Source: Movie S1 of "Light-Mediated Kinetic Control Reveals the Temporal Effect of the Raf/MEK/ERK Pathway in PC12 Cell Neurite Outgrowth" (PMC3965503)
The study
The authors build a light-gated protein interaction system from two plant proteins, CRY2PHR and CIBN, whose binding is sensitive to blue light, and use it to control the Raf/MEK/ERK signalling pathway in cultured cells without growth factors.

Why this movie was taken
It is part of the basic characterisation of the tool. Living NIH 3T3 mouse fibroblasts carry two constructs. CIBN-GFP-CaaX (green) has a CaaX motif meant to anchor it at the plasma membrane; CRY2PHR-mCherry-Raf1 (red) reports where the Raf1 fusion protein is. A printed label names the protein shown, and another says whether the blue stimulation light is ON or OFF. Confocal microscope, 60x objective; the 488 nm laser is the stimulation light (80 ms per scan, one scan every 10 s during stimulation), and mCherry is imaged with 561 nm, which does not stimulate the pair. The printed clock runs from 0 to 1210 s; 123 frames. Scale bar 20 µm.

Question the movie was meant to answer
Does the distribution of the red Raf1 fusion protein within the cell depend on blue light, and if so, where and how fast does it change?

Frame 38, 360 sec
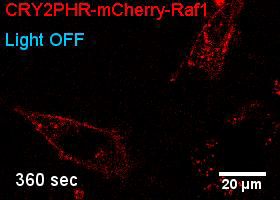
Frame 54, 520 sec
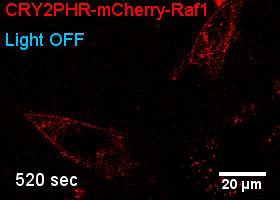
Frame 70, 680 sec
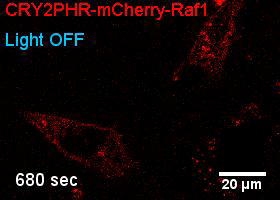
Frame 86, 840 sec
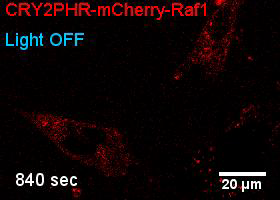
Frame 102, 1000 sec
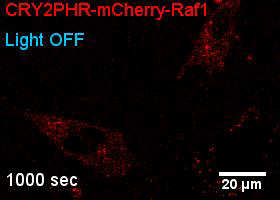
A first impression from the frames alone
Raf1 release after light-off looks delayed, then brisk, rather than a simple exponential. Seen: stimulation ends after 300 s, yet at 360 s the cleared cytoplasm has not visibly refilled. Haze appears only from about 440 s, refilling is about half done five to six minutes into darkness, and the pattern is nearly settled by 840 s. Known: independent CRY2 reversion with a half-life near 5 min should already release roughly a quarter of the bound pool by 440 s and leave over a quarter bound at nine minutes. Inference: a lag followed by a fast finish suggests Raf1 is held by more than one bond. CRY2 oligomers or Raf1 dimers could bridge several CIBN molecules, or freed Raf1 could be recaptured by spare CIBN-active CRY2 pairs. The tool would then have an off-switch with a grace period. Bleaching could hide early refilling, so the lag is not proven.

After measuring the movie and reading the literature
Raf1 refill looks delayed; membrane release less so
After blue light stops, the interior of one cell refills with Raf1 later than expected, but its membrane-to-interior ratio falls almost at once; the paper's averaged graph does show a slow start, with and without Raf1.

The test that counts against the finding comes first. If Raf1 were held back after light-off, the membrane-to-cytosol ratio, in which uniform bleaching cancels, should pause. In the lower fibroblast, the cell named, it does not detectably: neither the pointed end nor the whole cell prefers a lag, while the same test finds an injected 100 s lag in 39 and 40 of 40 simulations. The upper cell prefers a lag, but its trace is noisy and not monotonic. The count is 1 of 2 cells, weakly.

What the reader saw is still in the pixels. Light stops at frame 33 (310 s). Cytosol in the pointed end stays flat until about 590 s and then climbs from 39-40 to 58 grey levels; the right-hand cytoplasm bottoms near 450 s. But the rim is already falling within about a minute, and the ratio keeps falling after 840 s. A late rise of a bleaching signal is not the same thing as late release.

The movie does not exclude a modest shoulder. The ratio is not the bound fraction; converting it gives lags from zero to about four minutes, depending on how much brighter free protein makes the section. Joint fits disfavour a five-minute exponential at the bleach rate of an immobile speck, but at half that rate a free exponential wins in two of three datasets. Cell geometry also drifted.

The source paper already plots a slow start. Fig. 1D stays near its top for 50-100 s and then falls almost in a straight line. By eye it is about 75% at 200 s, against 48% for a five-minute exponential normalised alike; the lower cell of this movie gives 48-58%, nearer the exponential. The curve without Raf1 overlaps the one with Raf1, so Raf1 dimers are not supported. Fig. 2E shows phospho-ERK still near 88% after five dark minutes, compatible with slow release but also with downstream delay. The passages read give only a half-life of about five minutes.

Seen: a delayed refill in one cell, early rim loss, and a shouldered published average. Untested: mechanism. Excess lit CRY2, CRY2 oligomers and multi-step reversion were not distinguished. Avidity is proposed for persistent CRY2 clusters (PMC5601944) and about five-minute release is reported elsewhere (PMC5309899). None of the three other movies opened contains a Raf1 release phase.

Conclusion: in this movie mostly bleaching and geometry; any general shoulder is already drawn in Fig. 1D and independent of Raf1. Interest is low.

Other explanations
1. True shouldered release by CRY2/CIBN (excess lit CRY2, CRY2 oligomers or multi-step reversion), about 0.3. For: Fig. 1D; upper cell (noisy); joint fits at higher bleach rates. Against: lower-cell ratio, no lag. Fig. 2D-E, where pERK is about 88% after 5 min dark, 40% at 10, 17% at 30 (n = 2 sets), is compatible, but downstream signalling can itself delay; weak support.
2. Geometry/focus drift as main cause, about 0.12. For: late ratio 0.41 is below frame-2 value 0.69 in the pointed end. Against: would not be expected to give the same Fig. 1D shape across experiments.
3. Raf1 dimers bridging CIBN, about 0.03. Against: Fig. 1D Raf1-free curve overlaps.
Reader's recapture by spare CIBN: by inference gives no lag unless CRY2 is oligomeric or lit CRY2 is in excess. Not tested.

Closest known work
Nearest: PMC3965503 (source, opened): Fig. 1D already plots the slow-start release with a Raf1-free control; left as new is only a comment on its shape, not a new observation.
PMC5309899 (passages opened): CRY2-mCherry fusion on CIBN-GFP-CAAX, recruitment under 10 s, dissociation about 5 min; curve shape not discussed in those passages, figure not seen.
PMC5601944 (passages opened): CRY2 homo-oligomers alongside CRY2-CIB1; small aggregates dissolve within 10 min, large clusters of some variants persist at least 1 h, avidity proposed. Clusters, not membrane release.
PMC4589684 (passages opened): CRY2-Akt with Myr-CIBN, reversible; no lag in those passages.
PMC9062429 (searched for dissociation terms, no match).

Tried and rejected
Whole-section totals (confounded by bleaching and signal leaving the section). Joint fits with free bleach rate (degenerate). Frame 2 as the free-state template (geometry changed; a check stopped with invalid fractions). Right-hand puncta as bleach reference (5.2e-4/s early, about 0 overall). Several free-exponential fits reached bounds; their time constants are not used. My first draft made a real shoulder the best explanation (0.6); narrowed after the sensitivity test.
Could not be run: bleach-matched mCherry control, light-dose or CIBN-level series, oligomer-poor CRY2, raw 512x512 data. Fig. 1D was read by eye, not digitised.

